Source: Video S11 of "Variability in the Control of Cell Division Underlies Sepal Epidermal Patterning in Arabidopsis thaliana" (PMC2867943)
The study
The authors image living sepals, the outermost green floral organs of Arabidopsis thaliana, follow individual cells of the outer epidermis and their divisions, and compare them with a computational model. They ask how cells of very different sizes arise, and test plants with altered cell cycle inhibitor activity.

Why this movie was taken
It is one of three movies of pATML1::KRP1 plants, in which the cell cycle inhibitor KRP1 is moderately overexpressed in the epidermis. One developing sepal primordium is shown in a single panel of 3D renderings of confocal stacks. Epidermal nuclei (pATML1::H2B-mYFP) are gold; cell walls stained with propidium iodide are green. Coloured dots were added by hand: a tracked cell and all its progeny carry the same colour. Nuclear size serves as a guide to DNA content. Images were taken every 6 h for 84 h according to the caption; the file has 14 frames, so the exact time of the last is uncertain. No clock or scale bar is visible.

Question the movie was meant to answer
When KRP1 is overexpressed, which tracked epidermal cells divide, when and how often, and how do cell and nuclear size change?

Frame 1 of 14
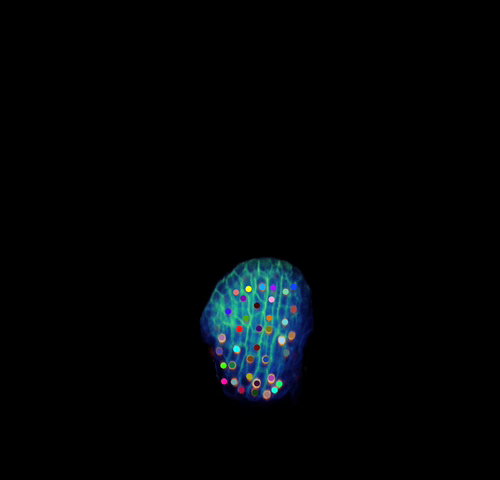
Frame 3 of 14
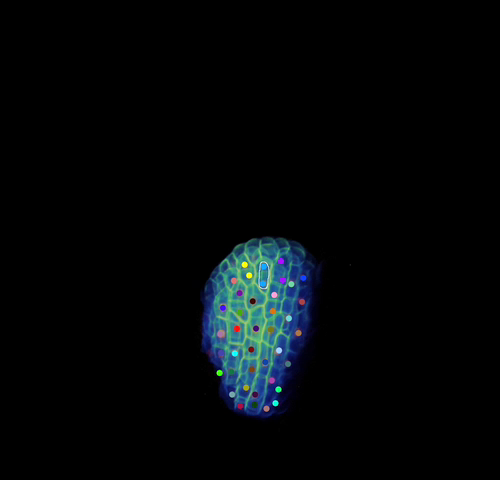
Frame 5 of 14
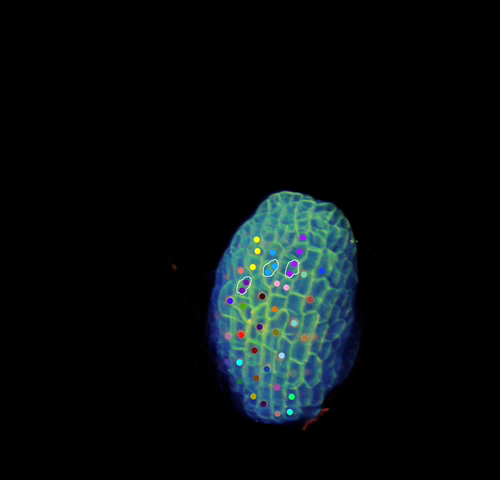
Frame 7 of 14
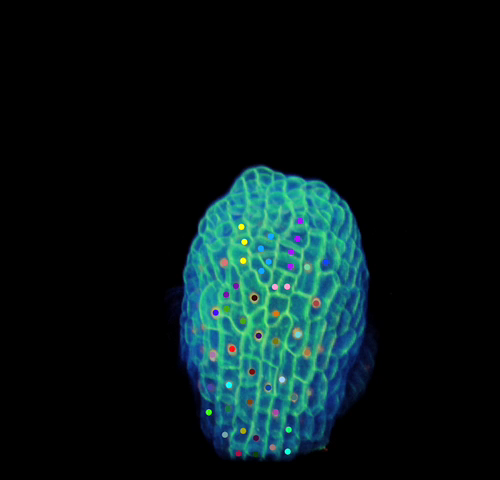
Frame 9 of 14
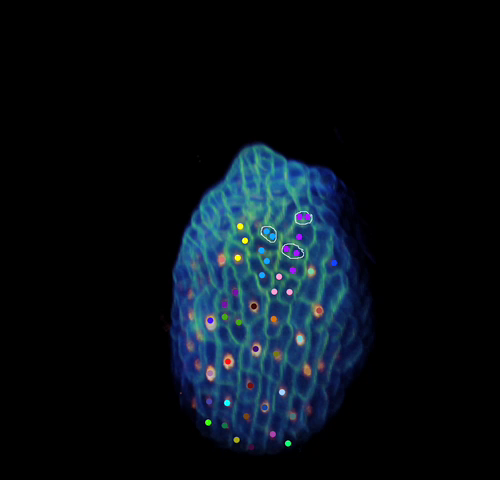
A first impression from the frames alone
The H2B reporter may map KRP1 supply: nuclear signal is weak where cells divide and strong where they do not. pATML1 drives both H2B-mYFP and KRP1, so nuclear brightness within one frame could double as a rough readout of inhibitor supply. In frames 1-2 the H2B rims are clearest in the basal half, where almost no founder later divides. In frames 10-11 mid-sepal nuclei are bright, while distal nuclei are sparse and dim. If this reflects promoter activity rather than DNA content or depth, a base-high ATML1 gradient could by itself confine mitosis to the subapical zone. Published work links high ATML1 to giant-cell fate (PMC5333958), so promoter level and endoreduplication could reinforce each other. The spatial match is seen; the link to KRP1 dose is inference. Higher ploidy also raises total H2B, and dots, depth and tilt confound brightness.

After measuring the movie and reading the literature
Nuclear brightness does not map the cell-cycle inhibitor
Nuclei of dividing sepal cells do look dimmer late in this movie, but the early base-bright pattern lasts one frame and does not predict who divides, and a wild type sepal without the added inhibitor shows the same late dimness, so brightness cannot be read as inhibitor supply.

The question was whether the glow of H2B-mYFP nuclei, driven by the same ATML1 promoter as the inhibitor KRP1, maps inhibitor supply and so explains where cells divide. The direct test, depth-corrected raw stacks with tagged KRP1, could not be run. What follows rests on brightness in rendered pictures.

The observation splits in two. In frame 1 the 38 tracked nuclei are brighter toward the base (rho 0.48), though less so with tighter measuring rings. Six hours later the trend has gone, and by frame 4 it leans the other way. Only 6 of 38 founders divide, and at their own height they match undivided founders in frames 1-4 and with five ring sizes. Six is few, so a small effect could be missed. The wall stain also fades toward the base in frame 1, and visible gold changes nearly threefold between neighbouring frames. Display, tilt and depth are the likely causes; which one is inference.

The late half is real. In frame 10 the 23 nuclei of divided lineages are dimmer than 22 undivided founders with every measure, also at matched height. The drop is 25 to 50% depending on the ring.

Does that need KRP1? In wild type Video S1, which has the reporter but not the inhibitor transgene, 24 of 24 progeny nuclei of divided apical lineages are dimmer than the dimmest of 11 large undivided nuclei, including away from the edges. This is one sepal and one frame. A second wild type, S3, agreed at first but failed with a tighter ring, so I do not count it. The late pattern therefore can arise without KRP1. Low ploidy, rendering blur of small nuclei and maturation near the tip are the ordinary candidates; I did not separate them, and undotted nuclei gave no consistent link between size and brightness.

Evidence against my reading: in a second KRP1 sepal, S10, 6 future dividers tend to be dimmer before dividing (p=0.07 and 0.048), though not at matched height (p=0.29 and 0.15). In S9 one guard-cell founder dimmed only slightly on division. Cell-to-cell ATML1 differences, which are known to bias giant-cell fate (PMC5333958), would fit S10 without any role for KRP1 dose.

The source paper does not plot brightness. It says small-cell islands escape although KRP1 is expressed throughout; Figures 3, 4, 5, S3 and S4 show no brightness analysis. Histone reporters serve elsewhere as ploidy proxies (PMC12599956). I put the axial-dose reading near 4% and the cell-by-cell version near 10%.

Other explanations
A. A base-high pATML1 gradient supplies KRP1 and confines mitosis: about 4%. For: frame 1 only, plus frame-wide late profiles. Against: frames 2-4; undivided founders in frame 10; small basal nuclei in wild type S3 are bright (22 nuclei, 120; a check, same ring caveat) where the paper says wild type division continues. 
B. Cell-to-cell, not axial, promoter differences bias fate before the decision: about 12%. For: S10, 6 dividers vs other founders, 35 vs 58 (p=0.07, frame 1) and 64 vs 105 (p=0.048, frame 3); PMC5333958. Against: S10 at matched height p=0.29 and 0.15; 2 of the 6 S10 dividers (black, red) were bright (74 and 58; 80 and 94); nothing in S11. The S10 ring was not varied. Even if true, endogenous ATML1 would do without KRP1 dose. 
C. Wholly dot-bleed or codec error: about 4%. Against: late difference holds in low-red dots (p=0.03-0.05) and 5 rings. For: ring choice does change effect sizes.

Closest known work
PMC5333958 (opened in passages) is nearest: same sepals; ATML1 concentration fluctuates cell by cell and its G2 peak predicts giant fate (AUC about 0.8), contrasted with a morphogen gradient. Differs: tagged ATML1 protein, quantified, no KRP1 plants. 
PMC12599956 (opened): total histone-reporter fluorescence follows cell area and is used as a ploidy proxy. Differs: pUBQ10 reporter, leaves and sepals. 
PMC9931181 (opened): review of ATML1 fluctuation and maturation from the tip. 
PMC2867943 (source, opened). 
Left as new: only the untested idea that the co-driven reporter could read KRP1 dose; searches showed no paper doing so. PMC5118908 and PMC7913478 seen as openings only.

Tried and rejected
Wild type S3 as the decisive control: withdrawn, because with a smaller ring 35 of 35 progeny nuclei reach the undivided range, against 7 of 35 with the first ring; small rings touch the dots, large rings miss small nuclei. Replaced by S1, where all measures agree. 
Automatic size-brightness test on undotted nuclei: 9-22 nuclei per frame, mixed signs (rho -0.42 to 0.47), no support for a general size-brightness rule. 
Whole-frame blob profiles: include dots and neighbouring organs; background only. They give weak base-bright trends in KRP1 S9 (0.02-0.45) and S10 (0.12-0.27), and in wild type S1 (-0.04 to 0.31) and S3 (-0.22 to 0.13). 
S9, one guard-cell founder: founder/neighbour ratio 0.81-1.10 before and 0.78-0.84 after division: only a slight fall, though plain by eye, so no proof that division itself causes dimming.

